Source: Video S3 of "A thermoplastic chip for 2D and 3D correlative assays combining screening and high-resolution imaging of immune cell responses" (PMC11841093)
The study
The authors make a disposable plastic microwell chip for microscopy of cells in 2D and 3D culture, and use it to study how primary human natural killer (NK) cells respond to tumour cells.

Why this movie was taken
It is a correlative assay in one microwell. NK cells were added to an adherent layer of A549 lung cancer cells, in medium with IL-2 and cetuximab, and filmed by wide-field microscopy every 3 min for 5 h. The co-culture was then fixed, stained in place and imaged by confocal microscopy. Markers: histone-mKate2 (A549 nuclei), CellTrace Yellow (NK cells), Sytox Green (dead cells) and, after fixation, an Alexa Fluor 647 antibody against granzyme B, a cytolytic molecule; plus bright-field. The colour assigned to each marker is not stated, nor is the NK pretreatment in this well. The movie opens with a title card and carries text labels, including one for the confocal part. No clock or scale is known.

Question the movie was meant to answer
What does each NK cell do to the tumour cells during the assay, and how much granzyme B does it contain at the end?

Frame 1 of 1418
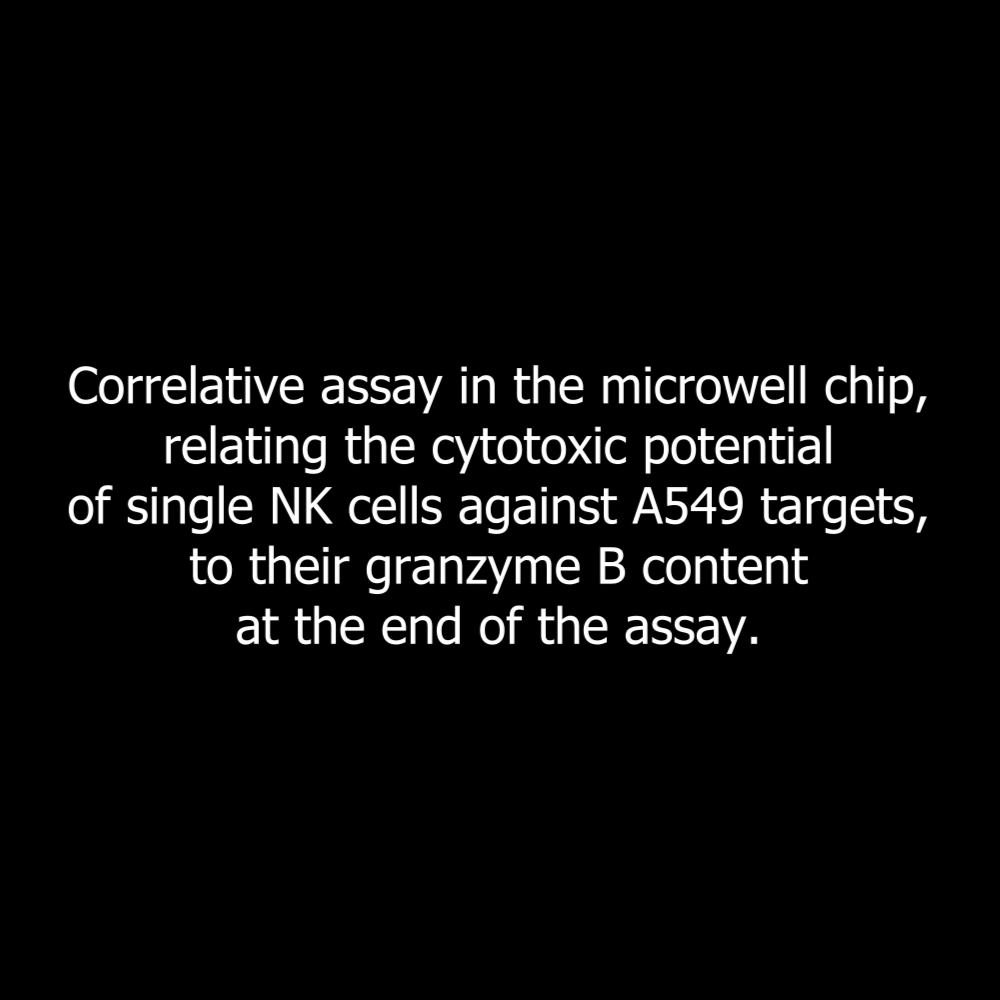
Primary human NK cells are about to meet a layer of adherent A549 lung cancer cells in one microwell, where each killer can be followed individually. From other work, A549 cells display EGFR, which cetuximab binds; the antibody's Fc end then engages CD16 on the NK cell and adds a strong activating signal to the NK cell's own balance of activating and inhibitory receptors. IL-2 supports NK survival and raises their cytotoxic readiness. An activated NK cell typically stops on its target, forms an immune synapse and moves its lytic granules there. Perforin opens the target membrane, and granzyme B enters and cleaves caspases and other substrates; death receptors offer a slower route. Sytox Green enters only once a membrane fails, so it reports late death rather than the moment of attack.

The experiment asks whether a cell's killing record matches its granzyme B at fixation. That endpoint is ambiguous: it is the starting store, minus what was released, plus any newly made, so a low level could mean a spent killer or a poorly armed one.

This frame is only the title card, stating that comparison; no cells are visible, so their starting state is still unknown.

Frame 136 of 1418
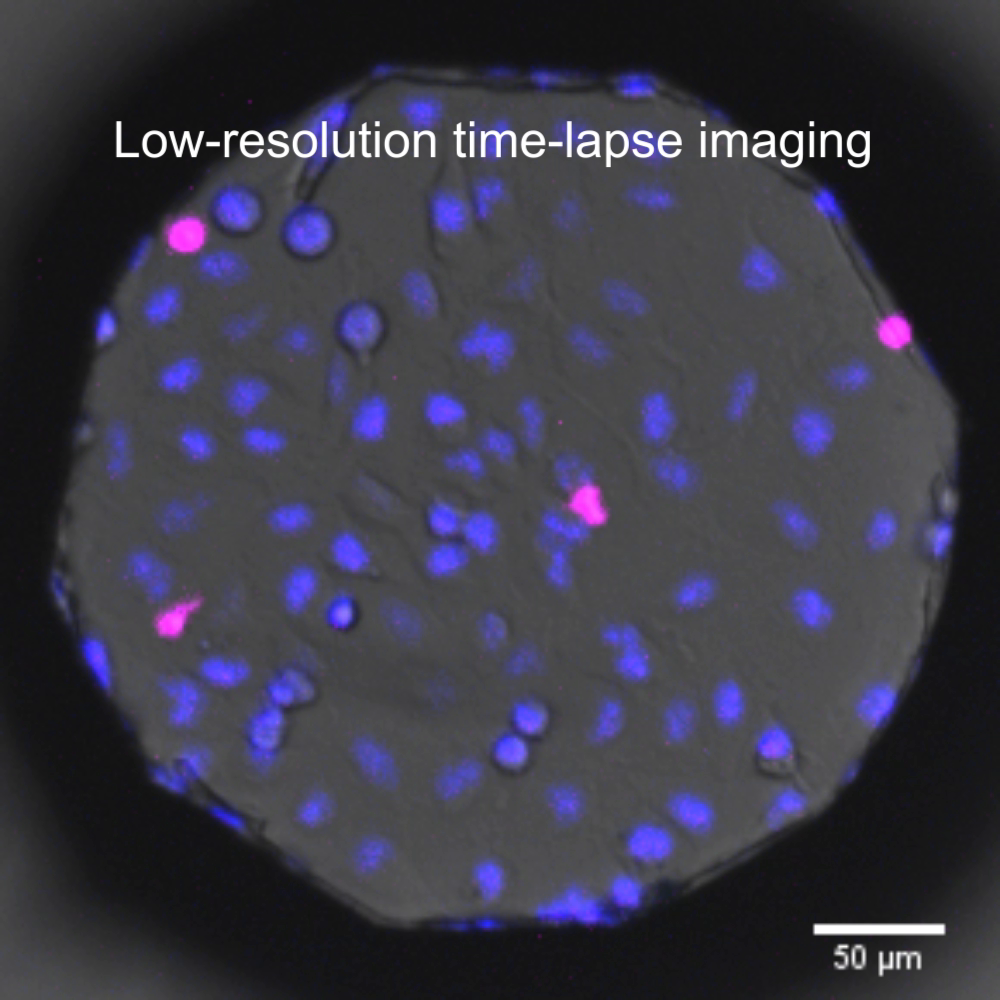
The A549 layer is largely intact, and only four NK cells face roughly a hundred tumour cells, so any broad killing would need serial attacks, and each death should be traceable to one killer. I infer the identities from form: the many oval nuclei carry histone-mKate2, and the few evenly filled small cells carry CellTrace Yellow.

Two NK cells at the well edge are round, as unpolarised lymphocytes are. The other two have changed shape: one is drawn out into a narrow extension, which suggests crawling, and a lobed one lies against a group of A549 nuclei near the centre. That could be target probing or an early synapse; one frame cannot separate them.

No clear Sytox Green signal appears, so membranes seem intact. Several A549 cells are already round, including a touching pair. They are probably dividing or poorly attached, since most have no NK cell beside them; rounding alone therefore cannot count as killing.

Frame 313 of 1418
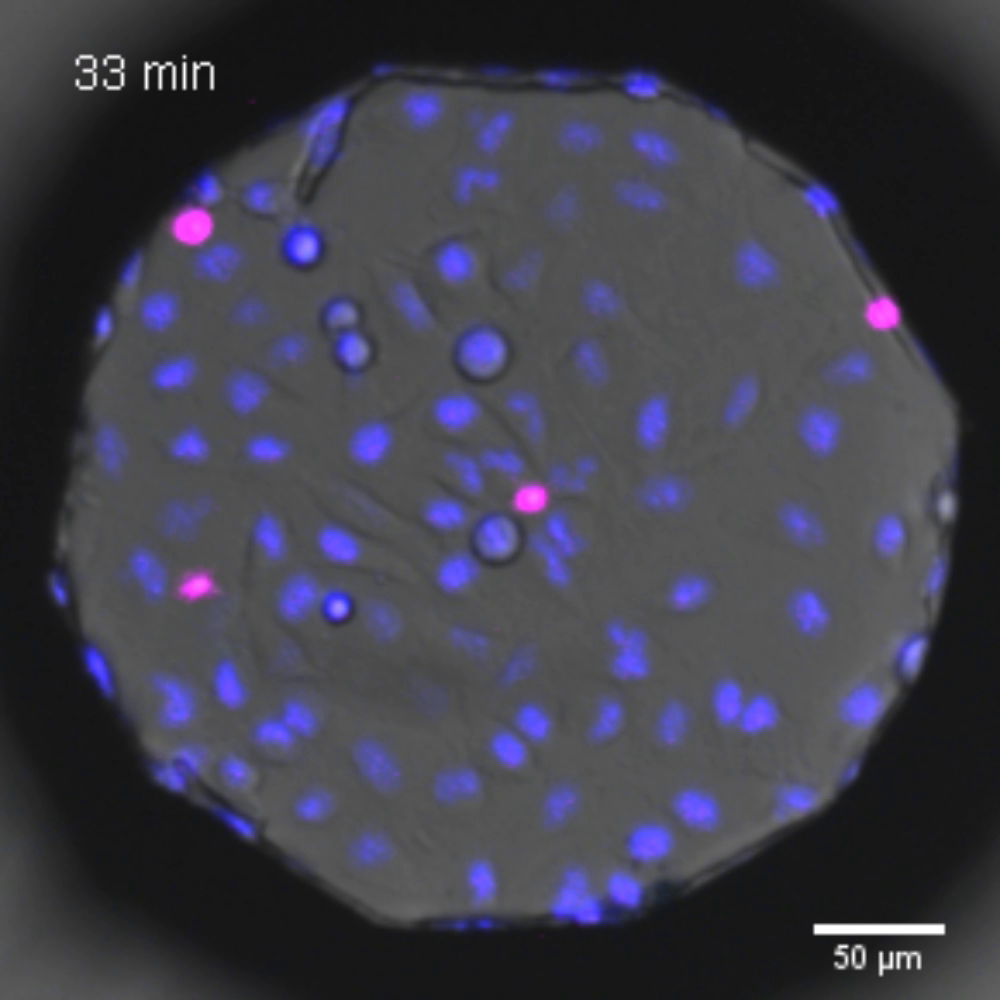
In the first 33 min on the movie's clock, the main activity in the A549 layer is division, and no cell shows a Sytox Green signal. One round A549 cell has been replaced by two smaller, touching round cells. The pair noted earlier has flattened back into the layer, as daughters do after mitosis, which supports division over poor attachment. A cell with a spread nucleus has rounded up far from any NK cell, probably entering mitosis.

The central NK cell moved about 20 µm, became compact and now sits beside a newly rounded A549 cell. The authors' labels give this NK cell 0 kills, so that cell is probably also dividing. The elongated NK cell, credited with 3, moved only about 15 µm, and the edge cell credited with 2 stays round.

Those tallies cover the whole assay, so their attacks are still to come or have not yet breached a membrane. The on-screen key confirms the identities I inferred.

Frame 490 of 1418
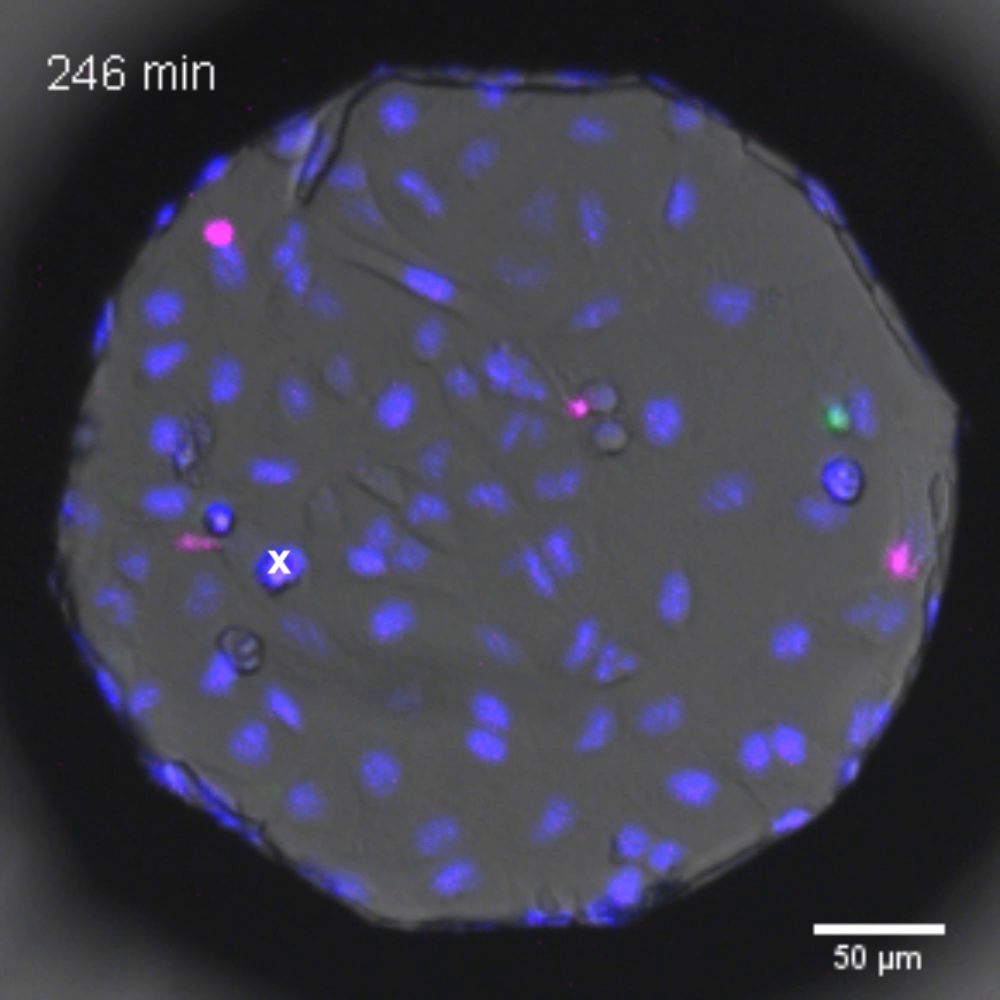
Two of the four NK cells do all the marked killing, in one burst: the left-hand killer's victims are marked by 66, 78 and 96 min, the edge NK cell's by 75 and 84 min. The edge cell crawled about 50 µm, passed both targets between about 54 and 69 min and moved on before either visibly rounded, so lethal contact probably took only minutes. The one cross left at 246 min is the left-hand killer's third victim, still rounded.

Contact continues after killing stops. Both killers touch A549 cells in mitosis, which finish dividing and spread. The central NK cell holds a newly divided A549 cell from 60 to about 140 min; that cell flattens again. From about 204 min it touches another, which divides by 228 min. Later contacts may signal too weakly, or these cells may resist. In other work, CD16 shedding lowers perforin release on repeat contact and speeds detachment (PMC6122987).

One victim becomes Sytox-positive from about 219 min, over two hours after marking. That suggests apoptosis with late membrane failure, but does not separate granzyme B from death receptors. One small A549 cell stayed round throughout, arguing against mitosis there.

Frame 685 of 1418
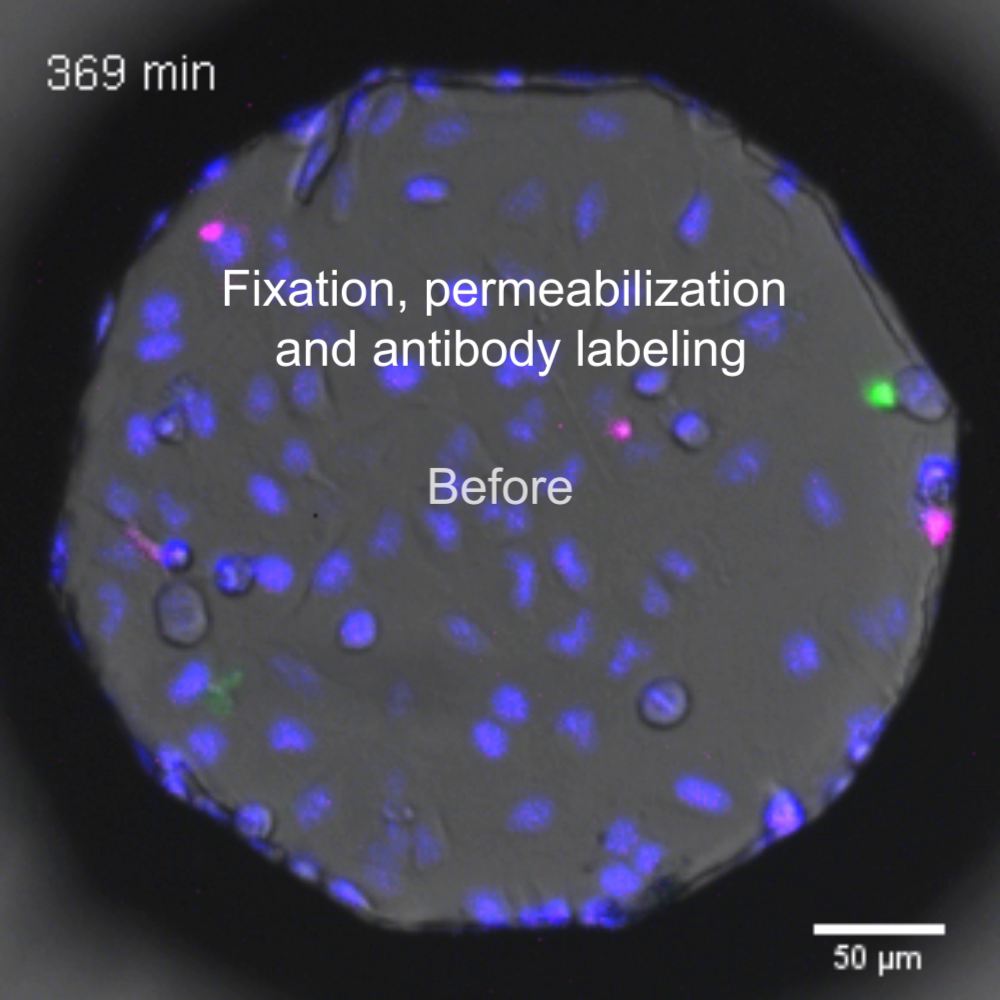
Death already set in motion reaches membrane failure, while surviving A549 cells keep dividing. Sytox Green in the right-hand killer's first victim brightens until about 270 min and then levels off, as more dye reaches its DNA. The left-hand killer's first victim, a lobed body, collapses by about 300 min and is weakly Sytox-positive from about 355 min, nearly five hours after it was marked, as expected of secondary necrosis after apoptosis. The other three victims stay without clear Sytox.

No new victim is marked. The right-hand killer, which had left its second victim for a dividing cell, comes back to that rounded, patchy victim by about 310 min and stays on it. The left-hand killer settles against the small A549 cell that has been round since the start. It also touches an A549 cell that divides by 330 min, and near the end lies next to another that rounds up. The central NK cell stays beside the two spreading daughters of the cell it touched in mitosis.

One rounded A549 cell shows a bar-like metaphase plate with no NK cell nearby, so rounding there is mitosis.

Live filming ends at 369 min. This is still the pre-fixation image, so granzyme B content remains unknown.

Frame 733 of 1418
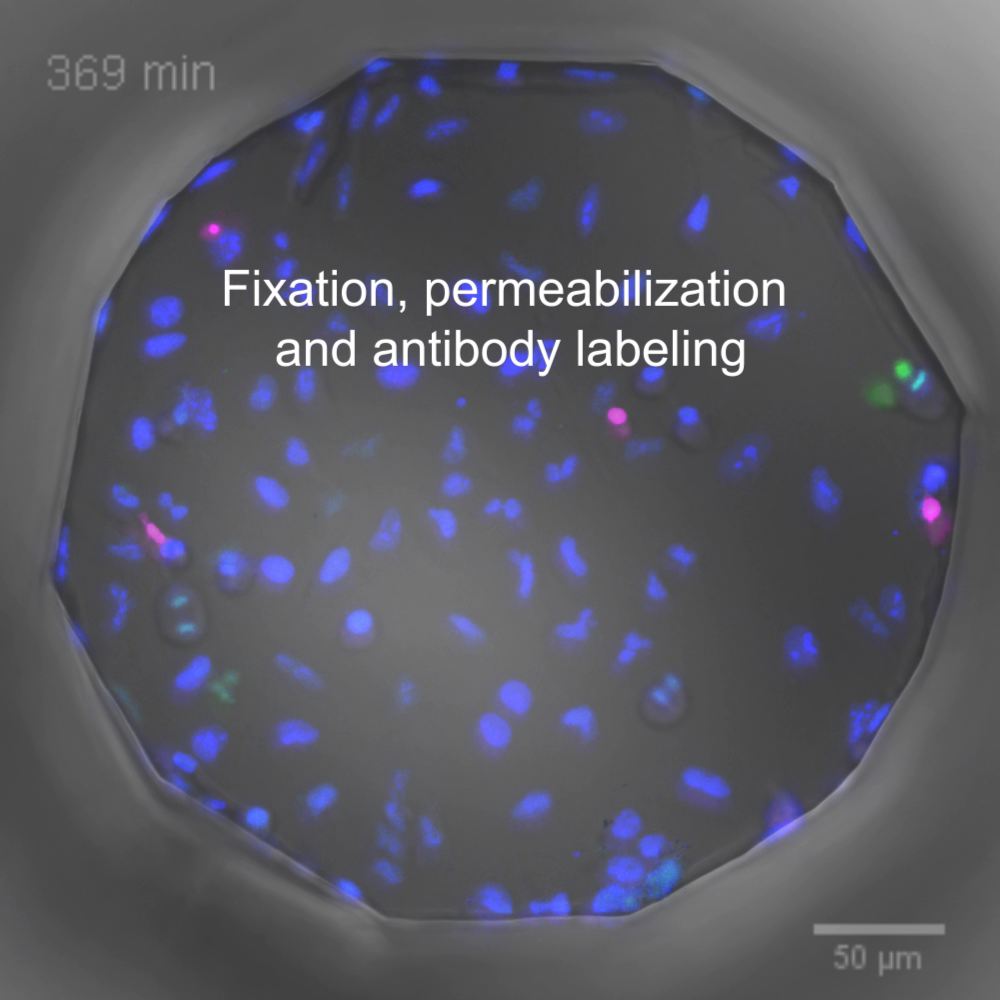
Fixation has stopped the co-culture with several A549 cells caught in mitosis, so the survivors were still cycling beside the killers. The round cell whose metaphase plate was visible at 369 min now shows two parallel chromatin bars, as in anaphase. Its chromatids probably separated in the minutes before the fixative acted. The large oval cell just below the left-hand killer, which rounded up in the last 20 min of filming, also shows two bars, so that neighbour was dividing, not dying. The round cell next to the right-hand Sytox-positive victim has a single plate.

The bars also carry Sytox signal: permeabilization opens every membrane, so from here Sytox no longer identifies dead cells on its own.

All four NK cells stayed close to their last live positions, so each killing record can still be matched to its cell. The Sytox-positive victim lies about 13 µm away. It had already drifted about 16 µm the same way in the last 80 min of filming, toward the neighbour that rounded up, so it was loosely attached and may have moved before as well as during staining. Live and confocal images still overlap, and no granzyme B signal can yet be distinguished.

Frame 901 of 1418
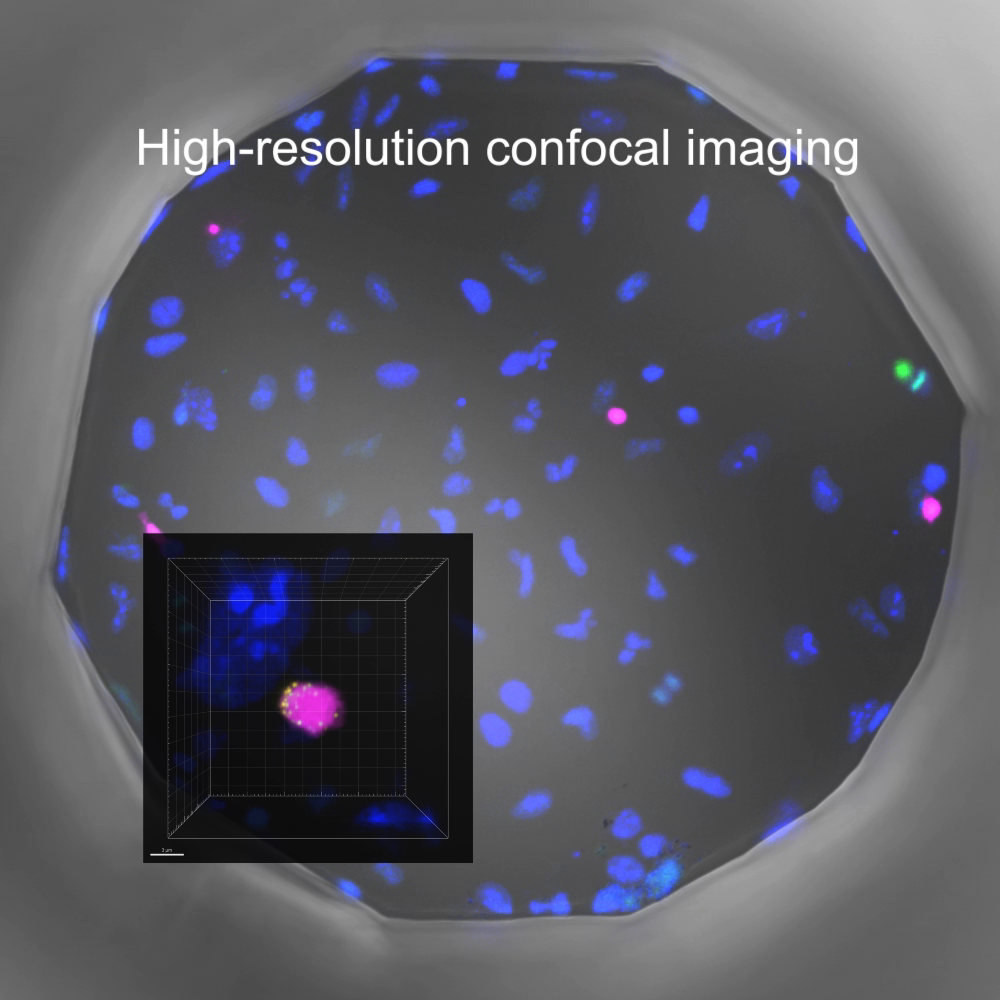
The fixed NK cell now enlarged still holds granzyme B, packed into discrete spots as expected for lytic granules. By its rounded shape and its neighbours, this is the central NK cell, the one with 0 kills. The patchy A549 nucleus next to it belongs to one of the two daughters of the cell it touched in mitosis from about 204 min, and it had stayed beside them since. It therefore failed to kill through long contact with granules in store. Too weak an activating signal, a dominant inhibitory one, or a block in granule delivery or release would fit better than an empty store.

The brightest granules cluster at the NK cell's margin facing that A549 nucleus, with others scattered around the cell. This could be partial polarisation toward a synapse, but the lymphocyte nucleus also crowds granules to one side, and a single viewing angle cannot settle it.

One cell's granules do not yet show whether the killers hold less. In the surrounding layer, only the displaced copy of the right-hand victim remains once the live image fades, confirming that the body moved between the last live frame and the confocal image.

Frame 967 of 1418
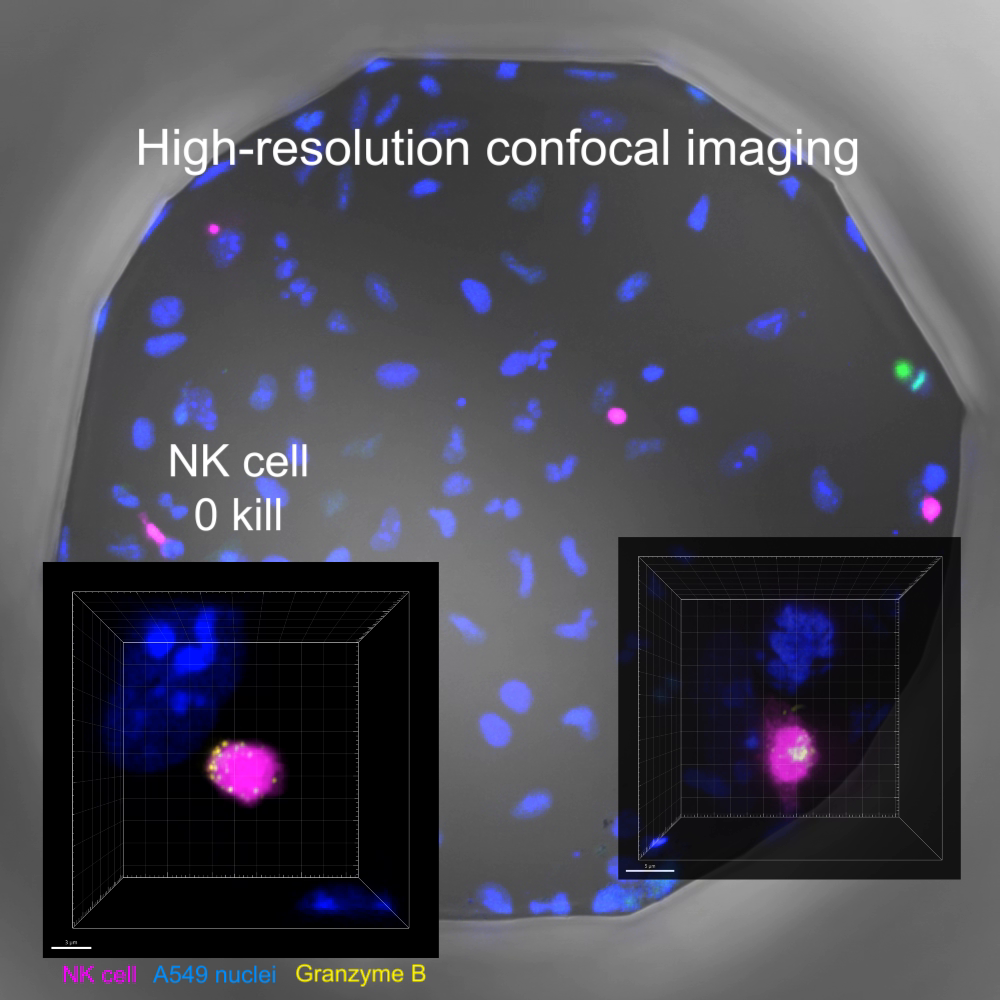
The right-hand killer still contains granzyme B more than four hours after its two marked kills, so complete emptying cannot explain why its killing stopped. It either kept granules in reserve or made more. In other work a kill uses only about 5–10% of an NK cell's granules (PMC9088006), so a reserve is expected. Its granules form one compact cluster, whereas those of the 0-kill cell are mostly separate spots along one margin.

Activating receptors make lytic granules converge on the microtubule-organising centre before they move to the synapse (PMC9088006). The killer's cluster fits that step, but does not clearly face the A549 nucleus beside it, so convergence without full polarisation is my best guess. Its short process suggests it was fixed while motile or attached. Faint granzyme B between the two may be released material, granules in a thin protrusion, or background.

That A549 nucleus belongs to the killer's own second victim, rounded since about 84 min and touched again in the last hour of filming. Its lumpy chromatin therefore fits apoptotic condensation better than mitosis. The killer's view is still fading in, at another magnification, so granzyme B amounts cannot yet be compared.

